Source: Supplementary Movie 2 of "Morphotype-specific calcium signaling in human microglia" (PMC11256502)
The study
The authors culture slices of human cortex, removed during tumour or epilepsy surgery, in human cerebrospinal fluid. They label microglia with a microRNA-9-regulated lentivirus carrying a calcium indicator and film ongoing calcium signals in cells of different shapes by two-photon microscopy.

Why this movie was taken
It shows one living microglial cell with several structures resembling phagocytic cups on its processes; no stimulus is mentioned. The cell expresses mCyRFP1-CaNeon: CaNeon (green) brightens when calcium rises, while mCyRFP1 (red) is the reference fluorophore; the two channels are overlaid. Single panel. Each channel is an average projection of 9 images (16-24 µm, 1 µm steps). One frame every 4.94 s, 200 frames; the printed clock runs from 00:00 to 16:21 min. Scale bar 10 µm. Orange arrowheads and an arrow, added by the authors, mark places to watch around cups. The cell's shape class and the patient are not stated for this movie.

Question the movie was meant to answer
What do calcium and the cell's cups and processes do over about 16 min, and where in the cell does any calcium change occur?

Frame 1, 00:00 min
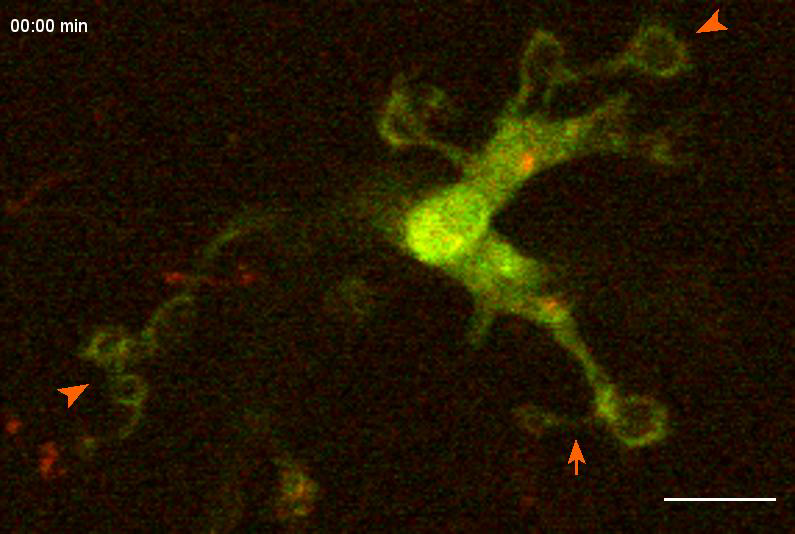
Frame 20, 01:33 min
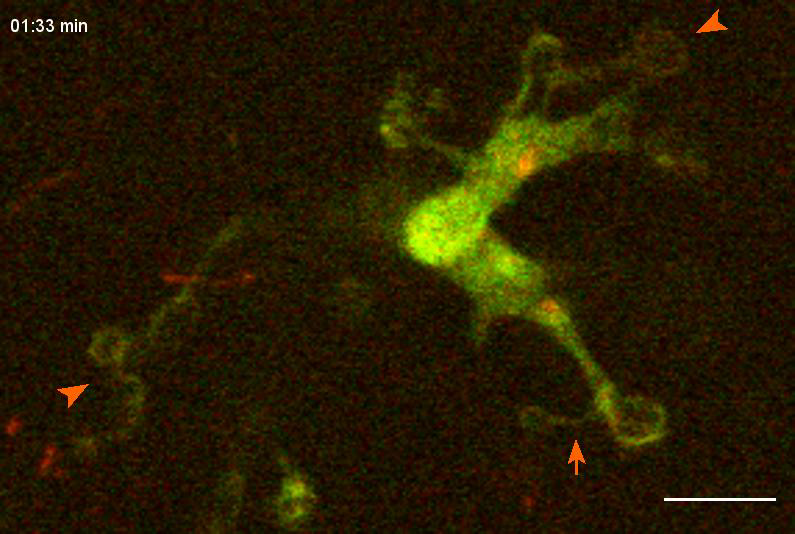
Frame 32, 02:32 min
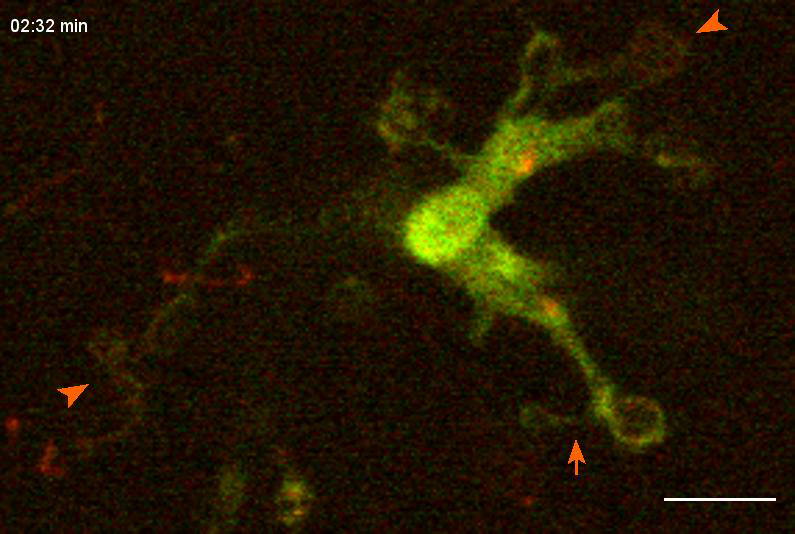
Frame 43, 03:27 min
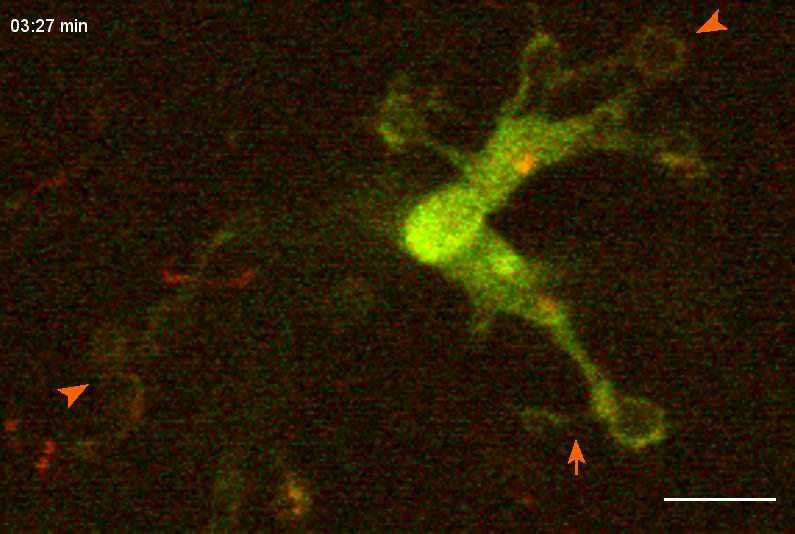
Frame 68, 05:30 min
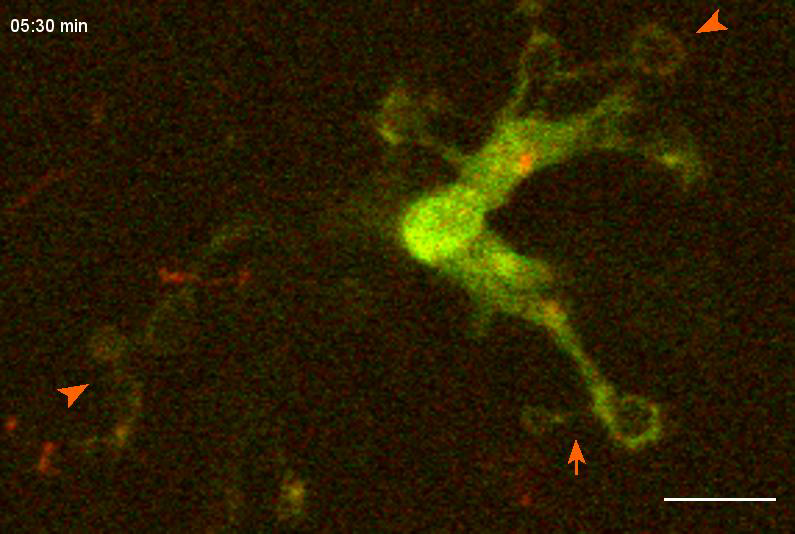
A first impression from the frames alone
Cups on separate processes cycle calcium nearly together while the soma stays steady. Seen: both groups start CaNeon-rich, fall by half near 01:00 and 01:23, recover near 05:55 and about 25 s later, fall near 07:39 and 08:08, recover almost together at 11:00-11:15, then fall in reverse order near 12:45 and 13:10. The mCyRFP1 rims persist and the balance in soma and trunks hardly changes. Inference: a wave through the cytoplasm should cross the soma, so timing could be shared through the extracellular space (for example purine release), membrane potential acting on peripheral calcium entry, or a soma signal too small to see in thick cytoplasm. The reversed last order argues against a fixed conduction path. Three cycles in one cell could still coincide by chance.

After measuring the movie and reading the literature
Distant microglial cups pulse together around a steady soma
In one human microglial cell, two of seven groups of cup-like process endings, about 58 µm apart, brightened and dimmed in calcium within about 40 seconds of each other over roughly three slow cycles, while the cell body, the trunks and the other five cups did not follow; whether something links the two groups or they matched by chance cannot be told from one cell.

The tests that would settle coupling could not be run: paired traces from the paper's other three cup-bearing cells, purinergic block, membrane potential, and a 3D trace of the left process. What follows concerns one cell.

The first reader said that two cup groups cycle in calcium nearly together while the soma stays steady. The pixels bear this out for 2 of 7 measured cup groups. After registration and local background correction, the green-to-red ratio of the upper cup and of the left group swings more than twofold while red changes little. All five complete edges (three falls, two rises) match within about 40 s. The soma follows by 0.5±1.0%. Four other cups show no significant following (U4 is slightly opposite, -0.10±0.07), and the small pulled cup correlates at -0.20. A correlation map lights up the two groups and their stalks.

The signal fades along each stalk, over about 5 µm above and about 13 µm on the slender process. Beyond that, isolated values of 0.08-0.13 remain, and the dim proximal process is uncertain by up to 0.17. The soma ratio also equals the cups' peaks, so a small somatic rise could be hidden.

What times the two groups is untested. Both shortened their interval (about 405 s, then 318 and 286 s), which favours a common cue, but that is one change. Against a cue, the lag drifts from +27-34 s to -11 s, as two clocks would, and the left group's larger part misses half-height on the fourth rise. Phase randomisation gives p = 0.002; independent oscillators of similar period match in 4-10% of runs, and the pair was chosen after looking. An object at the lower edge cycles about a minute late; a lag-tolerant test links it too (p 0.01-0.03), so either the test is lenient or the rhythm is wider. I lean slightly to local oscillators with little coupling (55%).

The one other movie does not repeat it: its soma takes part. A star-shaped structure there pulses with the main cell in ratio but not significantly in raw green.

The paper reports local transients around these cups. None of Figs 1-6 or supplementary Figs 2 and 5 plots a cup trace or timing between compartments, and plotted process events last at most about 60 s, against 105-136 s here. The nearest paper opened, PMC12772526, finds local process events not synchronised across the cell; PMC7402678 finds long events shared with the soma. What is left as new is the matched slow cycling of two distant cup groups in one cell: a new case of known compartmentalised signalling.

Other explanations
1) Shared extracellular drive, 25%. For: matched edges, no somatic signal; N may share the rhythm with a delay (rise-to-rise 297 s against U 299, L2 281); in mice TTX and P2Y12 antagonism cut process events more than soma events (PMC12772526). Against: cup U2, about 10 µm from U, does not follow; N, 18 µm from the left group, lags about 1 min, so one front at constant speed does not fit; N's falls do not shorten (about 391 then 405 s). Untested: no drug. 2) Shared messenger inside the cell, or soma calcium below detection, 12%. Against: soma modulation below about 1.5%. For: soma G/R 1.46-1.52 equals the cup peaks, so a small rise could be compressed; the proximal slender process allows up to about 0.17. Sensor Kd about 400 nM and up to 16-fold range (read from supplement text, column order inferred) speak against true saturation but do not exclude it. 3) Membrane potential gating entry, 6%. Against: the five other cups do not follow, unless they lack the entry path. Untested. 4) Imaging artefact, 2%: red persists, soma and other cups stay level in the same frames. 5) Cutting across these, about 10%: the left group belongs to another cell; its process is faint near the soma.

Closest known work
Nearest: PMC12772526 (opened, passages), mouse in vivo: process events mostly local, limited by branch points, not synchronised across the cell. Same: compartmentalised process calcium apart from the soma. Differs: no matched slow cycles of distant endings in the passages read. Left as new: 2 distant cup groups in 1 human cell with matching edges while 5 other cups and the soma do not follow. PMC11256502 (source, opened): local cup transients in this movie; no timing between cups. PMC7402678 (opened, passages): transients of 1-4 min and process-soma synchrony with spreading waves after status epilepticus; differs because the soma takes part. PMC5713335 (opened, passages): synchronous microglial calcium after LPS and bicuculline, shown at field level, not between cups. PMC9184625 (opened, passages): macrophage cytosolic oscillations about every 49 s on sensing apoptotic cargo, and phagosome-proximal rises lasting minutes; no paired distant cups. PMC5553643 (abstract opening only): ATP/ADP waves between BV-2 cells.

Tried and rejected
Focus change, drift, bleaching or laser fluctuation (red rims persist; soma and other cups level). A large calcium wave through the soma; a small one is not excluded. One extracellular front at constant speed (N, near the left group, lags about a minute). The reader's argument from the reversed last order: the reversal is about 2 SD, but the lag drift from +34±4 to -11±5 s is beyond error. 'Cups' in general: only 2 of 7 groups cycle. Movie 1 as a replicate: soma takes part, star's identity unresolved. N's fall 3 in a check (763±25 s) is cut off by the search window; a check gives 15.81 min.

